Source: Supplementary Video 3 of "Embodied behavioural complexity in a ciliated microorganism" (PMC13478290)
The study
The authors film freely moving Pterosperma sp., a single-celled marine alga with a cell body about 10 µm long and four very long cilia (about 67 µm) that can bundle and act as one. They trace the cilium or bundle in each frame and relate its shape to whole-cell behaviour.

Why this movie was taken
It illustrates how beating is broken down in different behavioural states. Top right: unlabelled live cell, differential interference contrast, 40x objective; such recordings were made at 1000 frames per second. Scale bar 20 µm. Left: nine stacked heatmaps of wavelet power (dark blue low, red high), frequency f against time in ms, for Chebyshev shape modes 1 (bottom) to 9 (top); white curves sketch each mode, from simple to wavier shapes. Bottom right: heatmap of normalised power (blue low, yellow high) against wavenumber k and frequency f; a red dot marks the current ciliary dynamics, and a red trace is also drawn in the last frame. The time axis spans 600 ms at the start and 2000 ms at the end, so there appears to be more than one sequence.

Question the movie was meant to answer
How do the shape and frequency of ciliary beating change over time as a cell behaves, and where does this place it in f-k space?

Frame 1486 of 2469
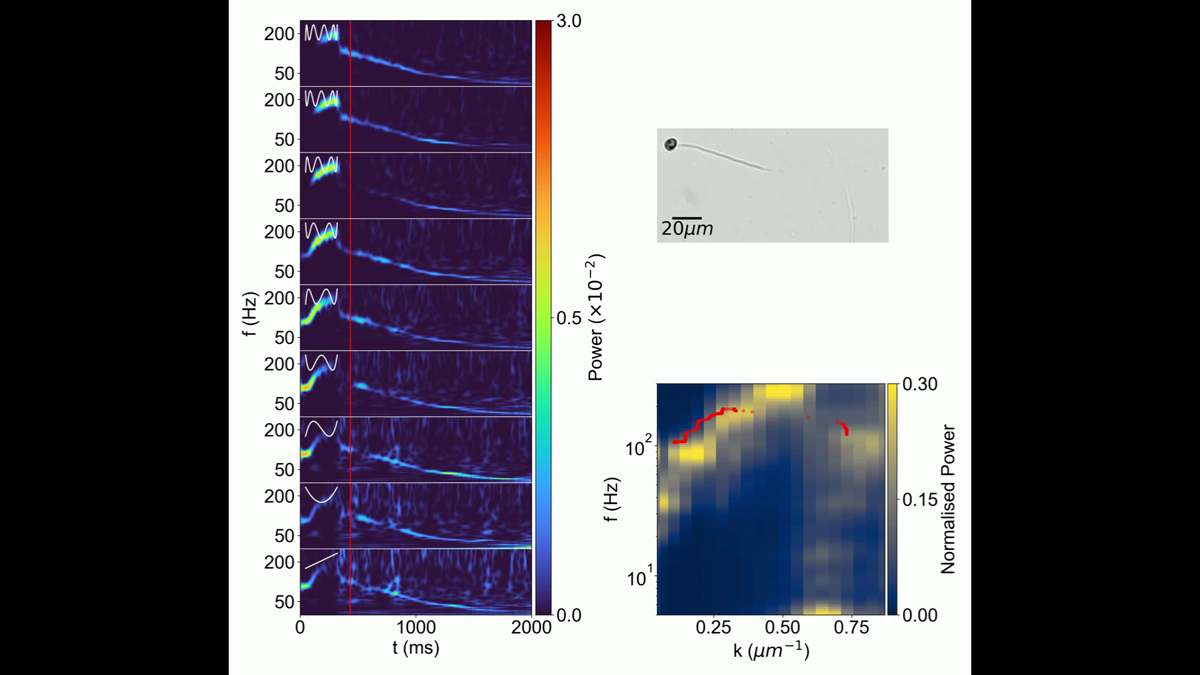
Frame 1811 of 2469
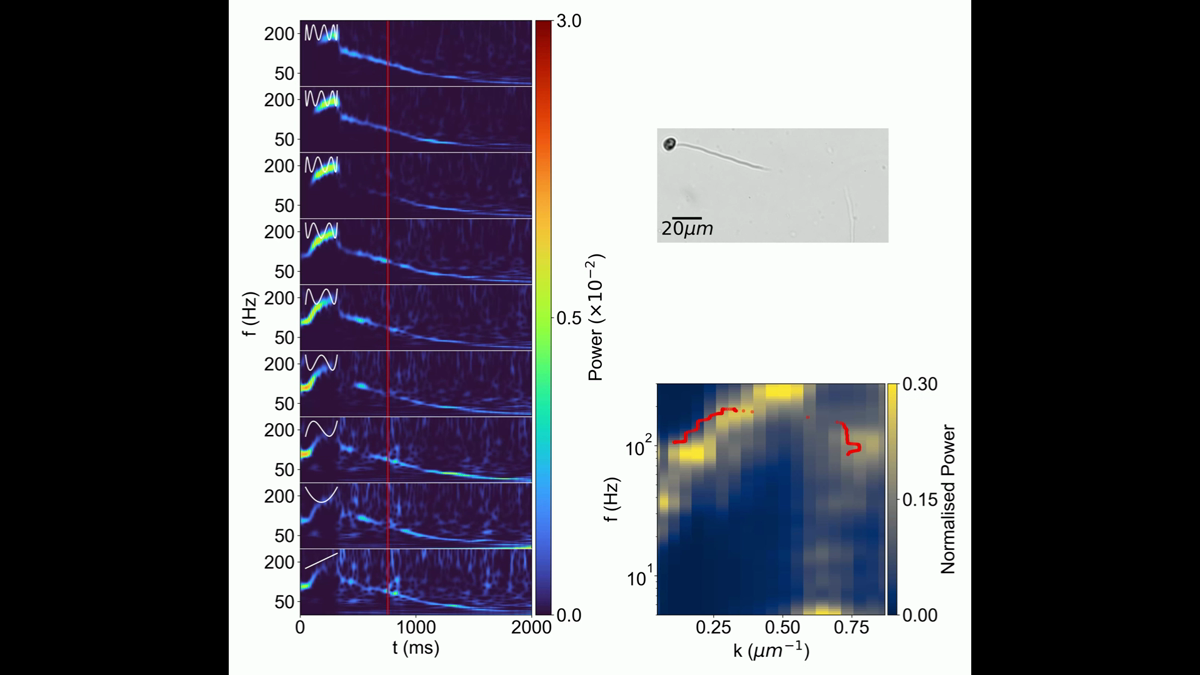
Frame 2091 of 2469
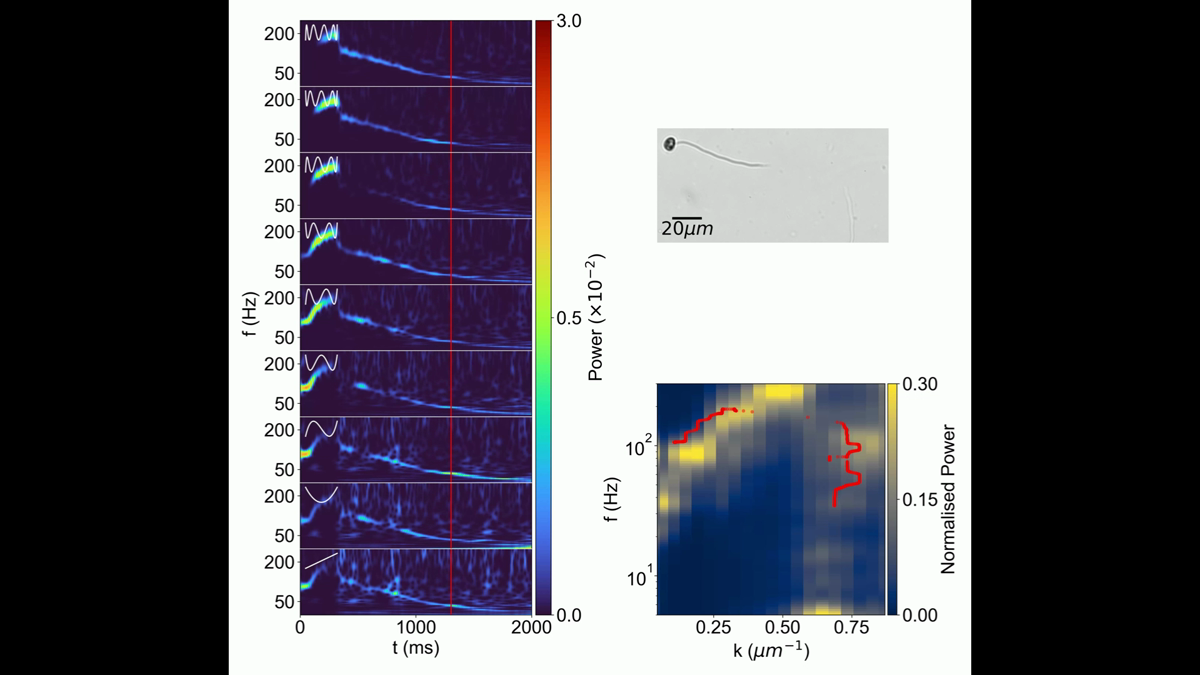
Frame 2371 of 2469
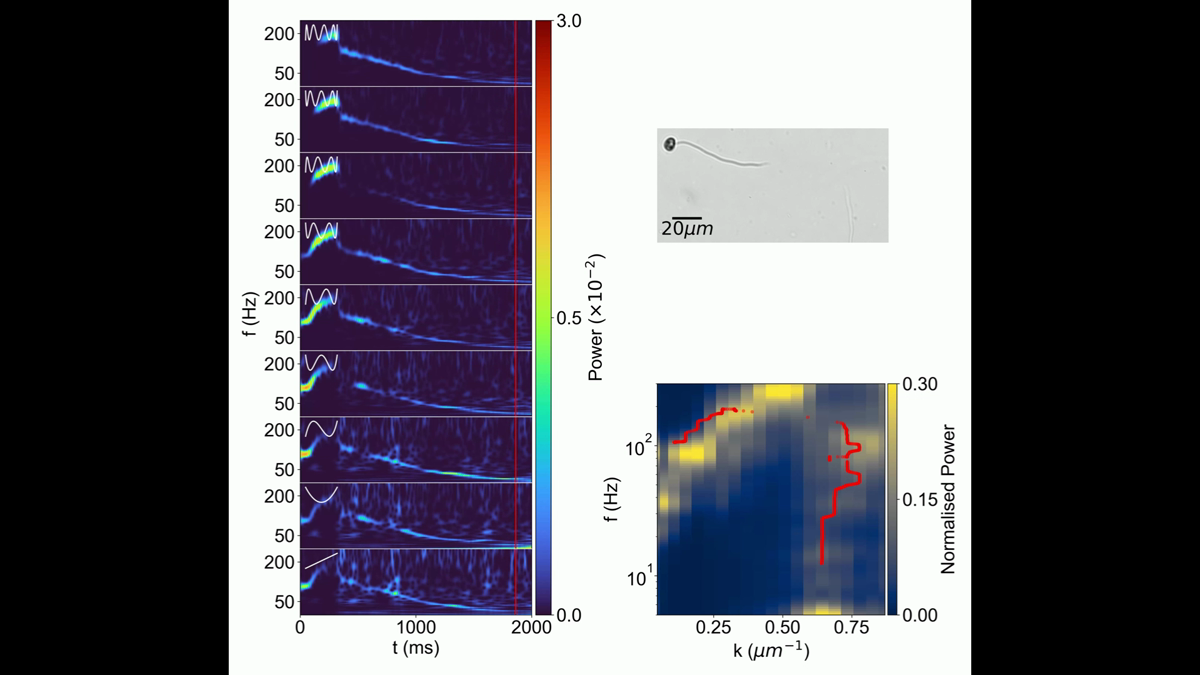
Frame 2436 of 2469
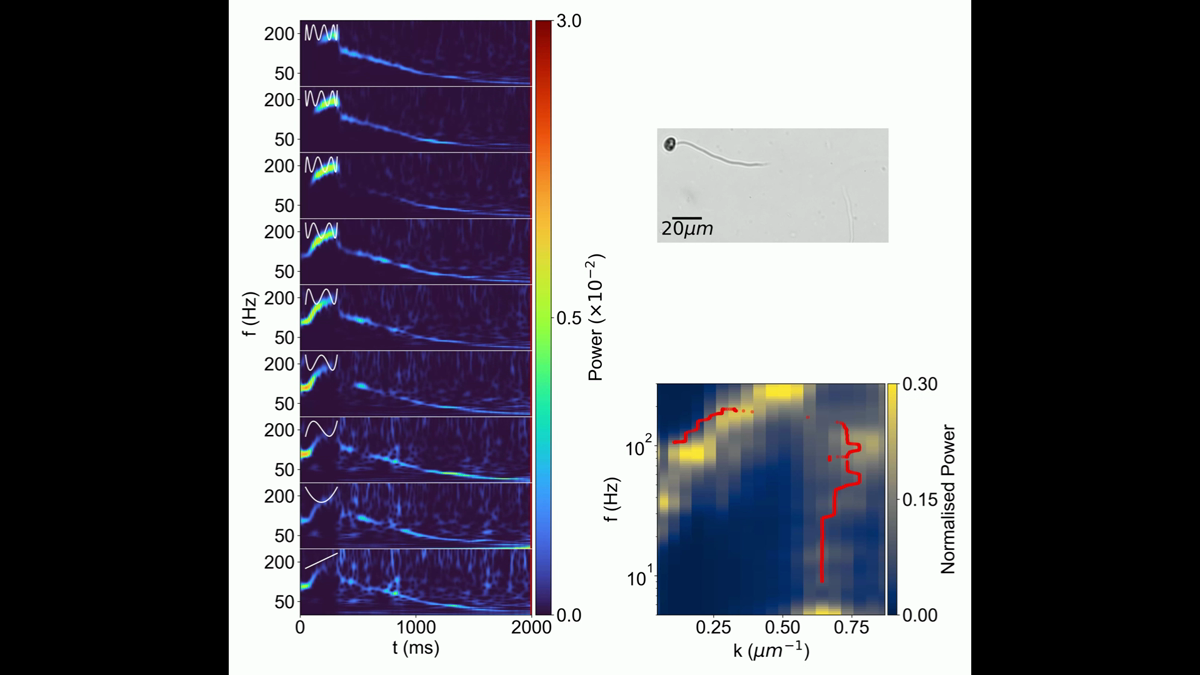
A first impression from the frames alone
A travelling ripple keeps nearly constant stroke and wavelength while its frequency falls about fourteenfold. Seen: after the halt near 330 ms, a base-to-tip ripple of about 0.17-0.2 µm persists to 2000 ms. Its frequency slides from about 125 to 9 Hz, while its wavelength lengthens only from about 11 to 13 µm. From the earlier readings, the fractional slowing is about 1 per second early and about 2 per second late, so a single exponential decay of one activator does not fit well. Known: minute oscillations occur in stopped Pyramimonas octopus (PMC7616082). Inference: the axoneme may have an idle oscillator whose clock can be turned down separately from its stroke and wavelength. In a simple viscous-elastic balance, slower waves would usually be expected to become longer.

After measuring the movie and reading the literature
Stopped algal cilia slow down, keep ripple shape
In one filmed stop of one algal cell, a tiny ripple keeps running down the cilia and slows about thirteen-fold in 1.6 seconds while its length grows only about a fifth; the paper already plots this nearly fixed length, and isolated cilia are known to change frequency without changing wavelength.

This rests on one stop of one cell; no other opened movie films a stop as it slows, and no perturbation could be run, so the cause is untested.

When the Pterosperma cell stops, its ciliary bundle straightens but does not fall silent. Sub-pixel tracking of frames 1386-2436 shows a base-to-tip ripple lasting from the halt to the end. Its frequency falls from 131 to 10 Hz while its wavelength rises from 11 to 13 um; its amplitude dips from 0.17 to 0.15 and ends at 0.22 um. Kept frames undersample the early ripple, so I unfolded the frequency; the authors' scalogram, calibrated from its own axis labels, agrees with a mean difference of 1.7 Hz and spread of 4.3 Hz. A second filament in the panel lacks the wave, and synthetic ripples are recovered accurately.

Geometry is therefore nearly, not strictly, constant. The distal part lengthens to 13-14 um and its stroke grows by about a third in 6 of 6 fits; near the base the change is small, but not zero in every segment. In another stopped cell, 2 of 2 splayed cilia ripple at 9-11 Hz with 10.6 and 11.2 um wavelength, so a bundle is not required; but their distal strokes reach 0.15 and 0.41 um, and one shortened its wavelength while slowing. Those speak against universal constants.

The interpretation is partly supported. Frequency does fall with little change of geometry. But slower waves need not be longer here: drag should be small beside bending (my estimate), and the exponent is -0.08 to -0.11, not -0.25. One activator is not excluded: falling exponentially and read through a saturating response, it halves the error of a plain exponential, although autocorrelated residuals mean no law is proved. A separate idle oscillator is possible but not needed.

The core is already in the source paper: its text describes the vertical band, Fig. 3h draws it near 0.56 per um, and the movie's red trace shows it. Isolated Chlamydomonas axonemes keep their wavelength when ATP lowers frequency, mean amplitude barely follows frequency, and Pyramimonas stops show submicron oscillations. What remains new is detail: the range within one live bundle, the amplitude record and the distal-weighted change. Many stops at full frame rate are needed.

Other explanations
(1) Tracking, stage or compression artefact: under 3%. Against: second filament at the ripple frequency is at least 7 times quieter; synthetic recovery; authors' scalogram with independent calibration. For: that filament shows up to 0.075 um of other motion early. Compression could lower early amplitude; not testable.
(2) Aliasing creates the trend: under 2%. For: the kymograph reverses near 600 and 1050 ms. Against: label-calibrated ridge agrees.
(3) Passive relaxation or cell rocking: about 3%. Against: travelling wave undiminished or growing towards the tip for 1.6 s.
(4) Fixed-stiffness viscous-elastic balance sets wavelength: about 5%. For: wavelength rises as frequency falls, most distally. Against: exponent -0.08 to -0.11, not -0.25.
(5) A separate idle oscillator: about 15%. For: scalogram ridges jump down at the halt, and the paper draws a separate vertical branch. Against: nothing measured requires one; no perturbation separates it from the swimming beat.
(6) Partial unbundling or a change out of focus produces the distal lengthening: about 15%, not exclusive of the others. For: distal only. Not testable at this resolution.

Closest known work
Nearest: PMC13478290 (source, opened): same cells and the same vertical f-k branch; no amplitude, position or decay law.
PMC12709253 (opened): reactivated Chlamydomonas axonemes; tenfold less ATP roughly halves frequency, wavelength unchanged; 'frequency and wavelength are uncoupled'. Same principle; differs in isolated axonemes, full amplitude, twofold range.
PMC12242449 (opened): frequency varies about tenfold with little effect on mean amplitude; differs in comparing separate axonemes.
PMC7616082 (opened): Pyramimonas octopus stops with submicron oscillation; run-to-stop follows a tanh of 640 ms; wavelength not found in the passages read.
PMC7857514 (opened): beat frequency Michaelis-Menten in ATP.
Left as new: the 13-fold range followed within one live bundle in one stop, its amplitude record, the distal-weighted lengthening, and the sigmoid-like slow-down.

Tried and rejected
A strictly fixed proximal half: held for the 6-34 um segment, failed for 10-38 um (3 of 3 detrends); narrowed to 'graded'. Scalogram agreement scaled on my own frequencies: circular in scale, replaced by label calibration. Exponential, exponential plus floor, linear, power law: poorer fits. Hill-2 of an exponential equals the logistic, so response order cannot be inferred. Proximal wavelength before 540 ms and short early windows: unstable. Standing-wave look near 600 and 1050 ms: sampling effect at the Nyquist limits.

